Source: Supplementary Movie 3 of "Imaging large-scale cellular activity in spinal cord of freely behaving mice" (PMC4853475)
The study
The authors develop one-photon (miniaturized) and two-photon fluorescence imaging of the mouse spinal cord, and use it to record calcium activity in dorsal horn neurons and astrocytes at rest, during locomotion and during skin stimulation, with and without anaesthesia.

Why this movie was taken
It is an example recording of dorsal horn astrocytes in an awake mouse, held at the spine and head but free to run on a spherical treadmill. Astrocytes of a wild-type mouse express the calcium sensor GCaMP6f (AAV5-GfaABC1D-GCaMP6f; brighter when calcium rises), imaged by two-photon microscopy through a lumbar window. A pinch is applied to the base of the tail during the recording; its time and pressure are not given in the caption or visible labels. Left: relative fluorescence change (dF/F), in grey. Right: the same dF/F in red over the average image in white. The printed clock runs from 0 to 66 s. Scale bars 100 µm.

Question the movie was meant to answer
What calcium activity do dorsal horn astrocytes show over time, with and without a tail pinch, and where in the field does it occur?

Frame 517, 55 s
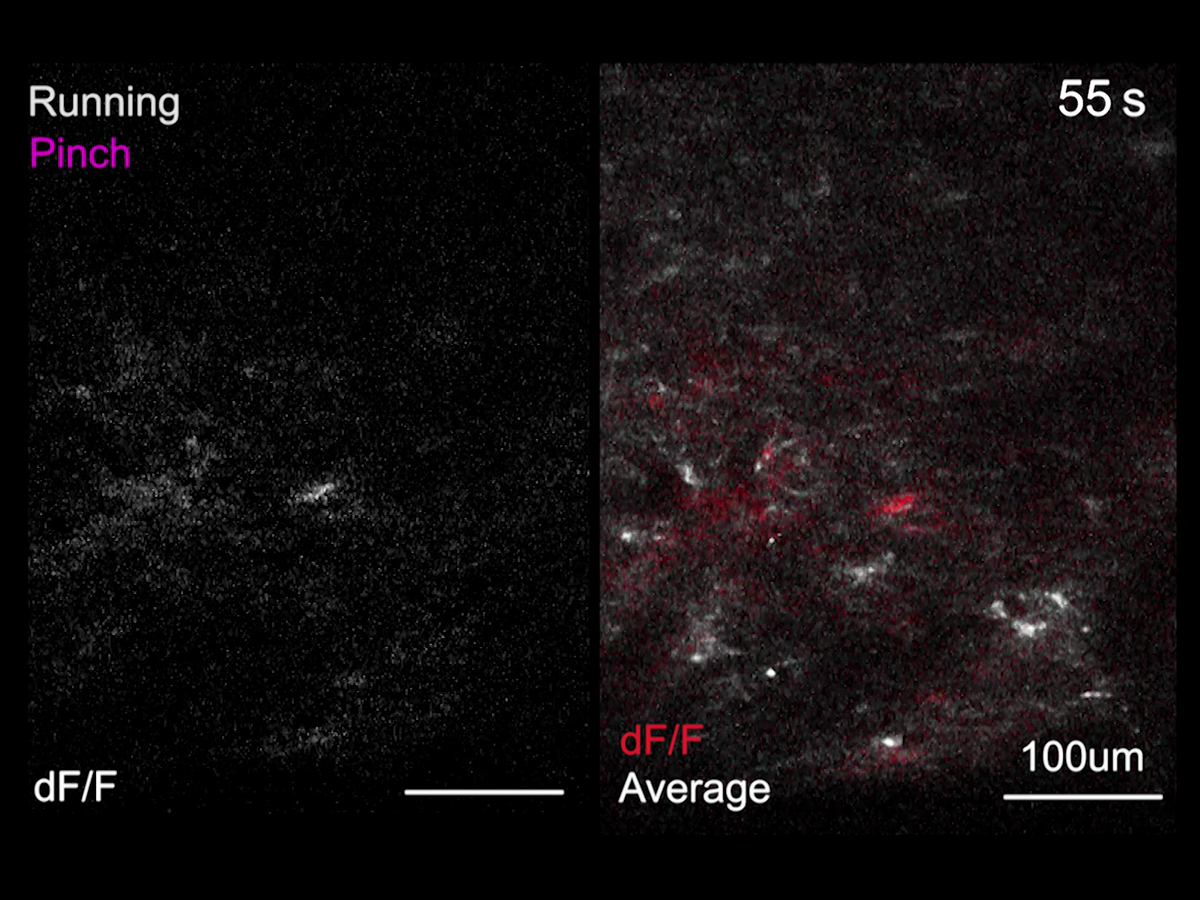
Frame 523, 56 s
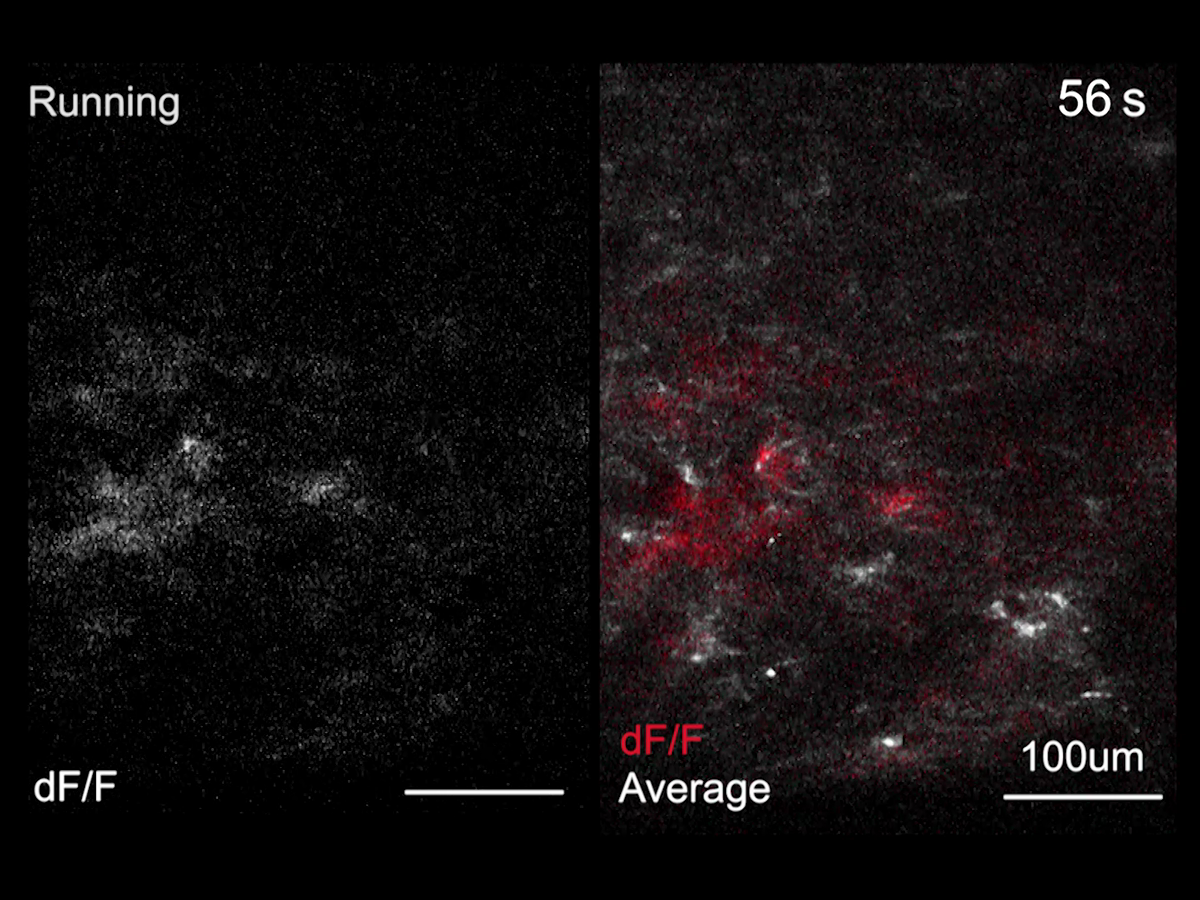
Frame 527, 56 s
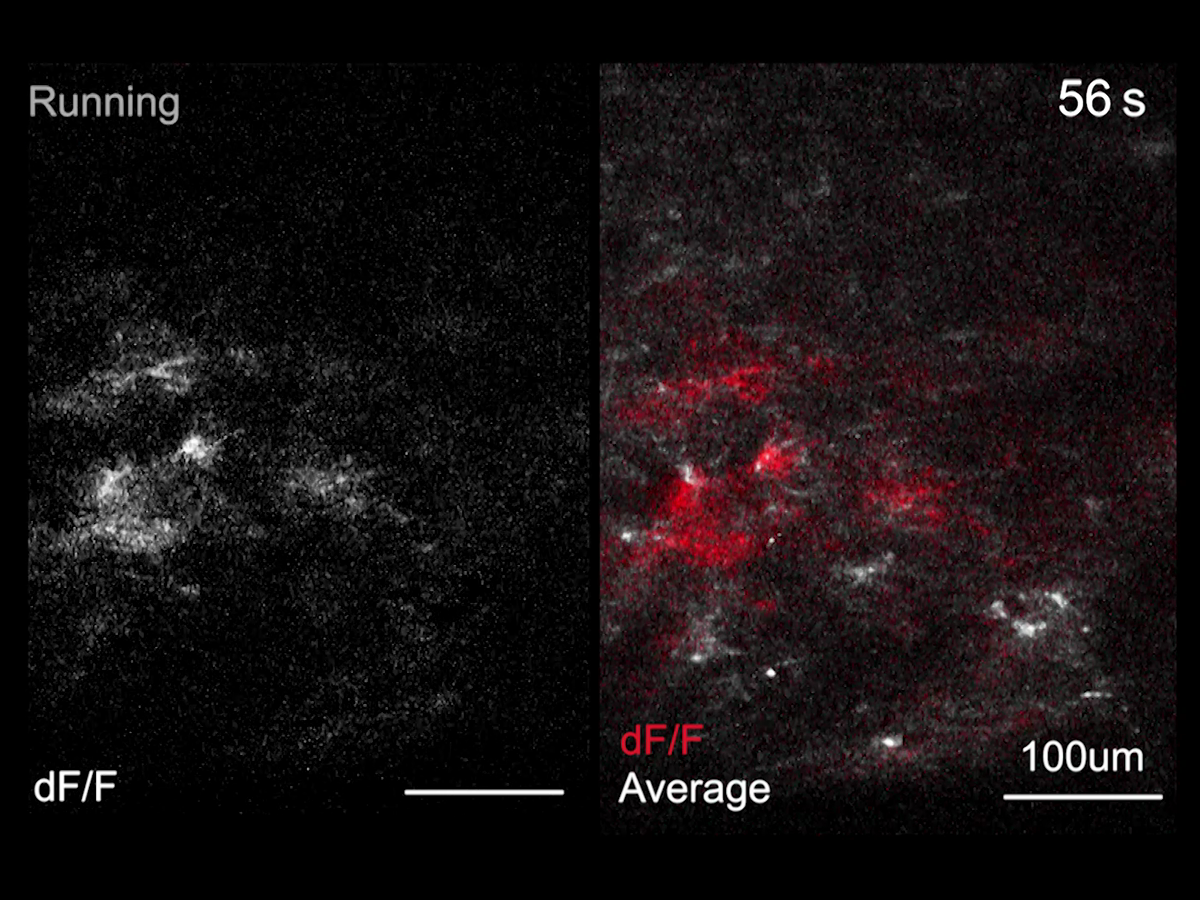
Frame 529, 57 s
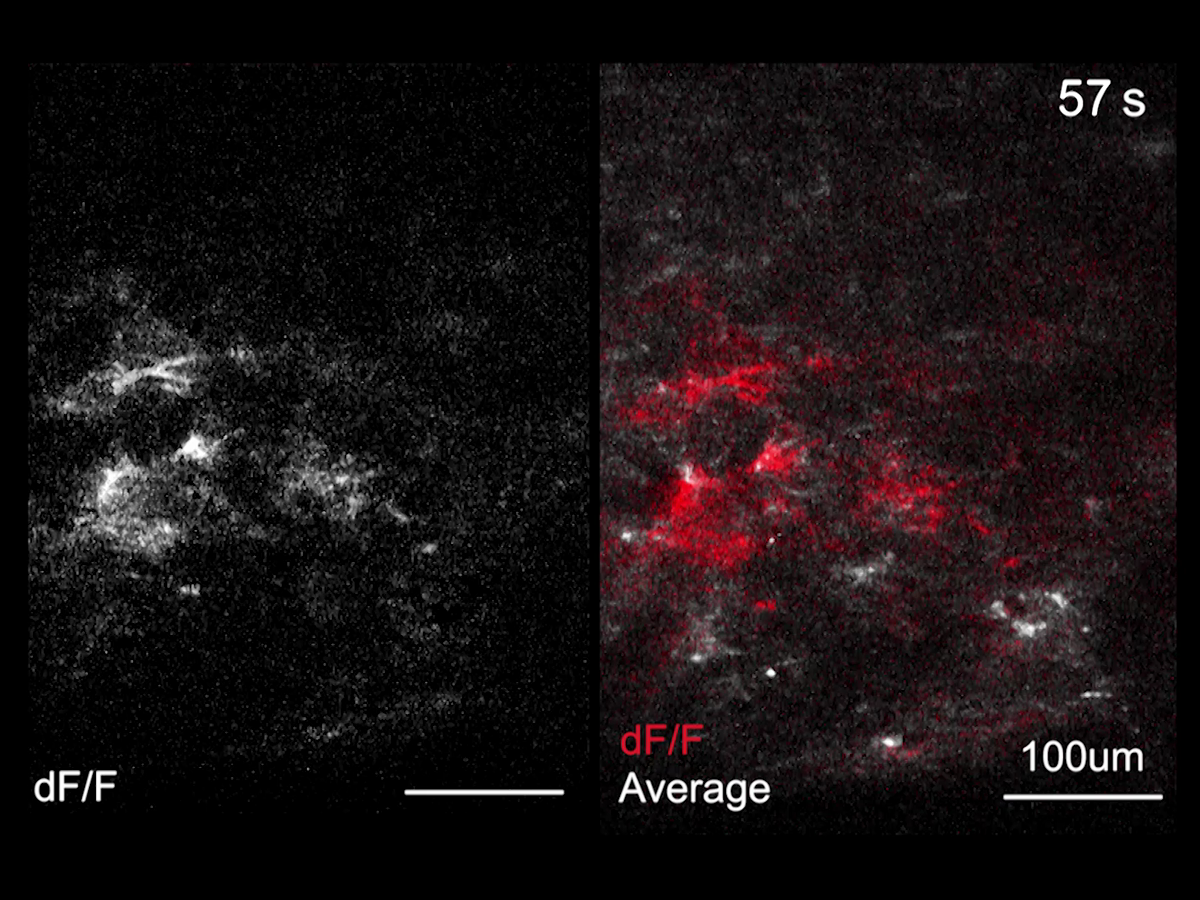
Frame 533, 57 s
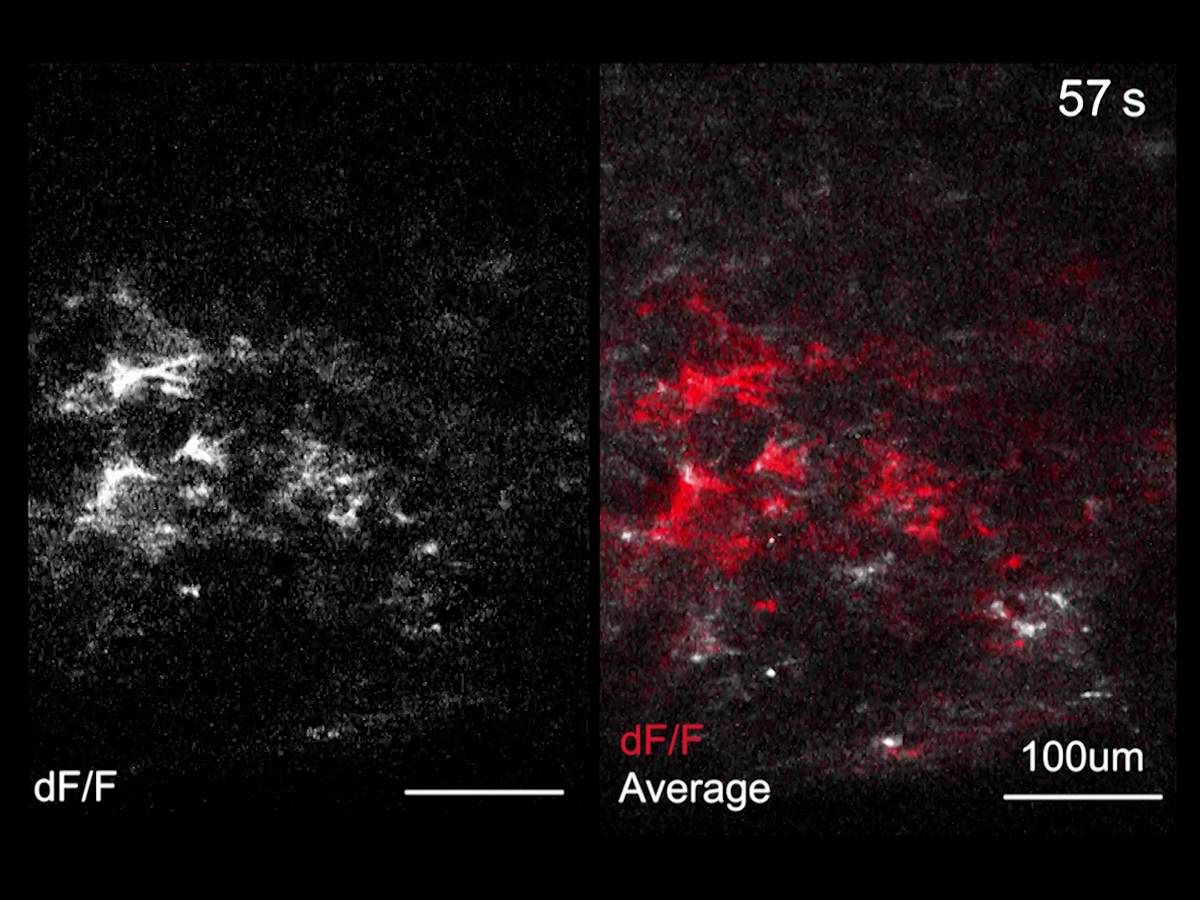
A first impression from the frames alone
Calcium shows in diffuse fine processes first, then forked branches, then a probable soma. Seen: haze at frames 517-523, a forked branch at 527-532, and a rounded body about 25 µm across where its arms meet at 537, as the arms dim. Established: process-to-soma recruitment is described in cortical astrocytes. Inference: fine processes sense the input and thick compartments are recruited when store release crosses a threshold. The cord was returning to focus over the same second, which could also turn haze into sharp branches.

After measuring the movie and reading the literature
Haze-to-branch calcium sequence coincides with moving focal plane
After one tail pinch, a mouse's spinal astrocytes seem to light up first as haze, then as branches, then as a body, but the tissue was probably sliding through the microscope's focal plane at the time, so the order cannot be read as calcium spreading inside a cell.

The test that would settle this, a static second fluorophore or a depth stack, cannot be run on this movie. What follows concerns one pinch event in one mouse.

The astrocytes do look as if they light up from the outside in: a faint cloud, then a forked branch, then a bright rounded patch. The cloud is extra fluorescence: the same areas stayed near resting brightness during an earlier run without pinch, when the tissue was also displaced, although not at exactly the same section. The question is whether the change of shape shows where in the cell calcium rose first.

It probably does not. At half-maximum, 1 of 4 cell regions (the tuft) shows a later bright compartment, by about 0.28 s in a display averaged over about 0.7 s. The upper cell, where the fork and body appear, shows no resolved lag, nor does a fifth region that fires later. Along the fork the middle leads; tip and body follow. Two results favour the reader: at 20% of peak diffuse pixels lead in 3 of 4 regions, by up to about 0.54 s, and beside the neighbouring bright cell one area follows another by about 0.8 s.

Meanwhile the section was changing. The fine texture of the image, a fingerprint of the optical section, lost its resting pattern before the haze, was least similar at frames 505-525, and regained it over about 529-565. The event's pattern went from mismatch (-0.10) to match (+0.17) with the resting image. Fine structure turned over at a similar pace in 4 of 4 regions tested, whereas 11 of 11 spontaneous events kept their shape better while fading, though they are smaller and 3 of 11 changed shape while rising. The simplest reading is that the cord slid back through the focal plane. Late recruitment of compartments bright at rest could mimic part of this. Plain blur is unlikely, because a nearby structure was sharp amid the haze.

In the source paper's Figure 6b, resting landmarks are missing at 4 s and the lower-right bright cell is back at 5-6 s (by eye). The authors report axial shifts typically ≤5 µm, correct only sideways motion, and in what I read claim no compartment order.

Seen: the picture, the weak timing differences, the changing texture. Inferred: axial motion as cause. Untested: any store-release threshold, and soma identity. Process-before-soma calcium is documented in cortex and hippocampus with lags of seconds; this movie cannot extend it to spinal cord.

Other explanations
(a) True process-to-soma recruitment within a cell (the reader's view), about 20% as main cause. For: established in cortex and hippocampus; tuft lag +0.28 s; diffuse leads at t20 in 3 of 4 regions. Against: no resolved t50 lag in the other 3 of 4; no lag in the fifth; the fork's middle leads its tip; lags are below the 0.7 s averaging; the section is changing. Store-release threshold: untested.
(b) Uniform blur sharpening, about 5%. Against: a bar (x 305-330, y 482-497) was sharp at 511-519 amid haze and lost contrast (0.66 to 0) by 525; the neighbour spot was sharp at 517 and softened by 527. For: the upper cell alone does sharpen, 0 to 0.18, at 523-527.
(c) Noise or display scale hiding branches, under 5% alone (approximate model).
(d) Saturation enlarging the 'body': likely contributes; clipping reaches 0.4% of the field at 535-539, and 25 µm exceeds an astrocyte soma of about 10 µm (established knowledge). Soma identity cannot be told.
(e) Different cells firing at different times: seen in t50 maps; explains order between cells, not within one.

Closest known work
Nearest: PMC11649242 (opened in passages): cortical astrocytes, sensory stimulation; arborization 11.1 s, soma 13.2 s, with a domain threshold. Same order; about 2 s rather than ≤0.3 s at t50, and with SR101 as structural channel.
PMC10278990 (opened in passages): cortex, locomotion; calcium starts in distal processes and reaches the soma.
PMC11089000 (opened in passages): hippocampus; centripetal spread over seconds, checked in 3D, z-motion events blanked. That control is missing here.
PMC10030868 (opened in passages): spinal cord; delayed, region-dependent astrocyte responses; no process-to-soma order in the passages read.
PMC3468146 (abstract only): spinal astrocytes after sensory stimulation.
Left as new: nothing biological; only the caution that the section changed during this movie's event.

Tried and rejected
White 'Average' as focus gauge: a static image, so useless. Registration borders: constant, masked. Top-left texture: contaminated by printed labels. Mean texture brightness: bright-cell region fell to 0.60 of baseline at 509, but event light confounds recovery; texture correlation used instead. Sharpness index: no field-wide rise. Five-sd onset times: unstable in several areas, so t20/t50 used. Three of 14 picks in the spontaneous-event search were the printed label and were excluded.

